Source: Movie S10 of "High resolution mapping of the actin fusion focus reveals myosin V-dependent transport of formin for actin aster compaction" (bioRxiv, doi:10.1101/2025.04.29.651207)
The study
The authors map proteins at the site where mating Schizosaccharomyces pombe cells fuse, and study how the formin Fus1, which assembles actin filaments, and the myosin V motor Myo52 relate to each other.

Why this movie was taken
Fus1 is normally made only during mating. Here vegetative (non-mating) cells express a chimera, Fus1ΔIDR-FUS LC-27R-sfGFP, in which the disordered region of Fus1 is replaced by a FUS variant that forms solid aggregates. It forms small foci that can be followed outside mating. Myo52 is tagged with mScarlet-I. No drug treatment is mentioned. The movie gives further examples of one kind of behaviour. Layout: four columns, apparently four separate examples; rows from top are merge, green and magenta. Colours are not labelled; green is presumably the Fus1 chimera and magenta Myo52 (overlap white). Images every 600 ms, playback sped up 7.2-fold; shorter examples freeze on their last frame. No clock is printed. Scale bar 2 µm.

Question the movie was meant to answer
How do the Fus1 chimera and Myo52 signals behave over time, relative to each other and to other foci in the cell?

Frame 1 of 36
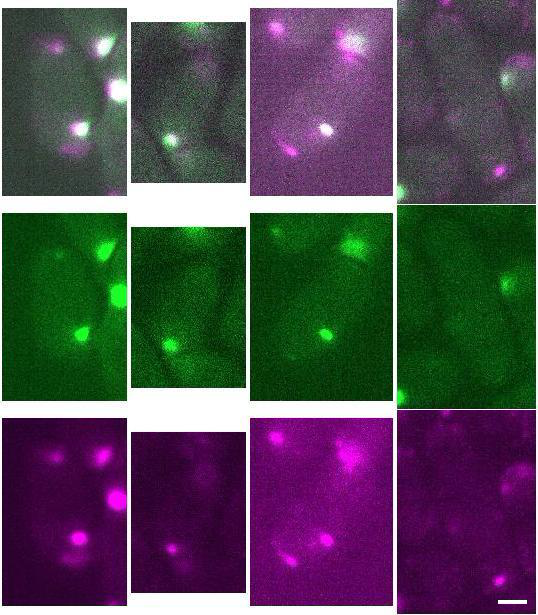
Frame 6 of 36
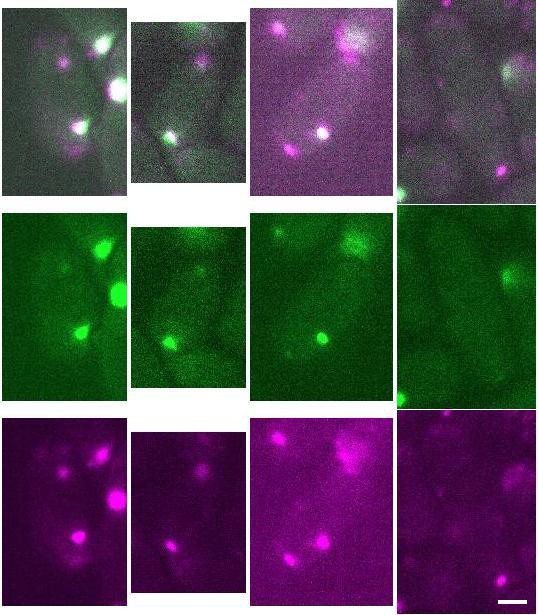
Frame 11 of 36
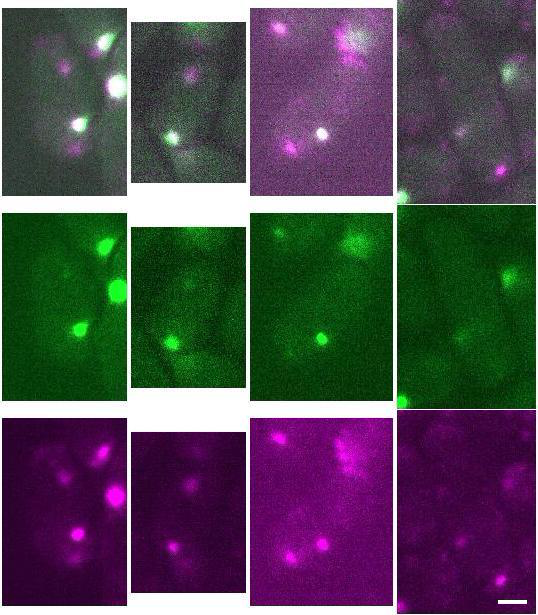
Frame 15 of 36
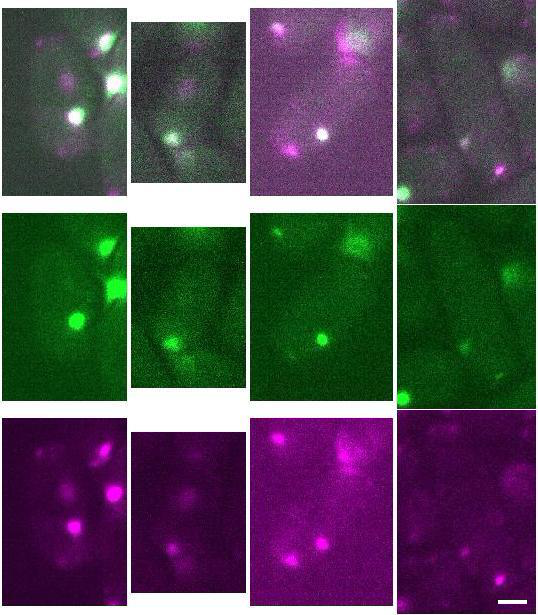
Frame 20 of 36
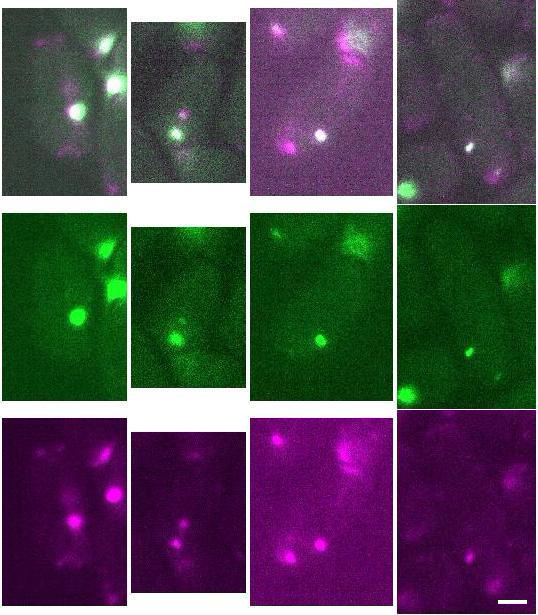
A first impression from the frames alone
Approach speeds up as the gap shrinks. Seen: from the notes' measurements, the second cell's spot advances at about 0.4, 0.3, 0.7 and then 1.2 µm/s in successive intervals; the third pair waits about 15 s, then closes within about 1.8 s. Established: drag on a particle pulled by a constant force should give a roughly steady speed. Inference: the pull grows at short range, for example because more filaments of one aster reach the partner, giving a capture radius set by filament length. The fourth pair's slower last step shows it is not universal.

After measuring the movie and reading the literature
Merging foci speed up late, in bursts
In five merging pairs of formin-myosin spots in living yeast, the last stretch of the approach was faster than the earlier part, but it came in bursts and pauses, and whether nearness itself causes the speed-up cannot be told.

What cannot be settled comes first. Actin was not imaged in these pairs, depth was not measured, and every pair was shown because it converged. The cause of any speed-up is therefore untested.

The first reader saw an approach that quickens as two Fus1-chimera/Myo52 foci come together. The average trend is real: closing was faster near than far in 5 of 5 pairs tracked, three here, one in S9 and one in S5. This count favours the reader and made me withdraw my first, stronger statement that distance is irrelevant. It is also what selecting merging pairs would give, since such a clip must end in a run. Example 1 was not counted; its track was fastest early, but badly defocused.

The form of the speed-up differs from the reader's. Example 2 closes at 0.32 µm/s and then holds 0.74 ± 0.04 µm/s over the last 3 µm. During its final steps the small focus slows slightly, while the large one moves to meet it. The reported 1.2 µm/s was not found. Example 3 drifts for about 16 s, then closes at 0.6-0.8 µm/s. Three of five pairs slow down again at a smaller gap before the final run: S9, example 4 and S5 column 2. Stepwise speed fits better than a smooth law of the gap in four of five pairs and ties in the fifth. The same fits recover a smooth law in 12 of 12 simulations that have one.

Controls are limited. Two S5 foci that do not merge also alternate bursts and pauses, one reaching 0.9 µm/s far from the large focus. S4 has no chimera partner, but its focus runs towards a Myo52 haze at mid-cell, so it is a weak control.

I favour stop-and-go transport along actin, with Myo52 the likely motor, at about 0.6. The paper shows actin and Myo52 dependence for long-range movements in general, and cited Myo52 speeds span these values. A chance of starting a run that rises with nearness remains open (0.25). A continuously growing pull is least likely (0.1). Movement in depth probably explains part of the slow phase of example 2, though not of example 3.

The source paper describes convergence and plots one kymograph (Fig 5E); I found no closing speeds. The nearest opened paper is on Myo52-driven cytoophidia. What is new is small: closing speed against gap for five selected pairs. Unselected pairs, in 3D, with labelled actin would decide.

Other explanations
1. Proximity raises the chance of starting a run (variable-length filament capture), speed then set by the motor. About 0.25. For: faster near than far in 5 of 5; the large focus moves towards its partner at the end of example 2. Against: scattered run onsets. Not excluded.

2. Pull that grows continuously as the gap shrinks (the reader's idea). About 0.1. For: 5 of 5 trend; power law ties in S5 column 2. Against: flat final 3 µm in example 2, re-slowing in 3 of 5 pairs, smooth law beaten in 4 of 5.

3. Motion in depth. Probably contributes in example 2: blur rises at frames 11-14 as the 2D speed drops. Assumed blur factors give 3D speeds of 0.49-0.81 there against 0.79-1.04 at frames 14-18, uncalibrated. It does not explain example 3, which stays near focus. About 0.5 that it explains much of frames 11-14; it also weakens the 'step' reading for example 2.

4. Tracking artefact: the unresolved merge probably supplied 1.2 µm/s (inference). Repeated frames excluded: example 2 freezes only after frame 25.

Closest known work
Nearest, opened: PMC6292696, Myo52- and actin-dependent transport of cytoophidia in fission yeast, directed phases at 0.05-0.5 µm/s (mean 0.15); it cites 0.5-2 µm/s for Myo52. Same: membraneless cargo, same motor, intermittent motion. Differs: no formin, no merging pairs. Left as new: only the closing-speed-against-gap measurement for five merging formin foci.

PMC3386988 (opened): exocyst dots moved by Myo52 at about 1.2 µm/s; single dots, no pairs.
PMC5614989 (opened): formin Cdc12 and Myo2 beads coalesce at 93 nm/s by search-capture-pull; same pairwise idea, different motor and slower.
PMC5409535 (opened): fusion-focus coalescence needs Rng8/9; no approach speeds in passages seen.
PMC9671092 (opened): Fus1 IDR condensates; only opening passages returned.
PMC34590 (Motegi 2001): not available.

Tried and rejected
Smooth gap power law: worse in 4 of 5 pairs, tie in the fifth. Quadratic acceleration: worse than the best stepwise fit in the 4 pairs tested, although for example 2 with all frames it beat a single step (-83 against -55). Common capture distance: onsets scatter. My own first claim that distance does not set speed: withdrawn as too strong after a check. S4 as partner-free control: downgraded. Depth correction: inconclusive. Example 1: fastest early (up to 0.71 at frames 4-5) and slower later, which goes against the general claim, but no gap series was made and it is heavily defocused at frames 16-20, so not counted among the five. S5 column 3: speeds up to 0.6-0.9 on the way towards other foci, but no gap was measured.

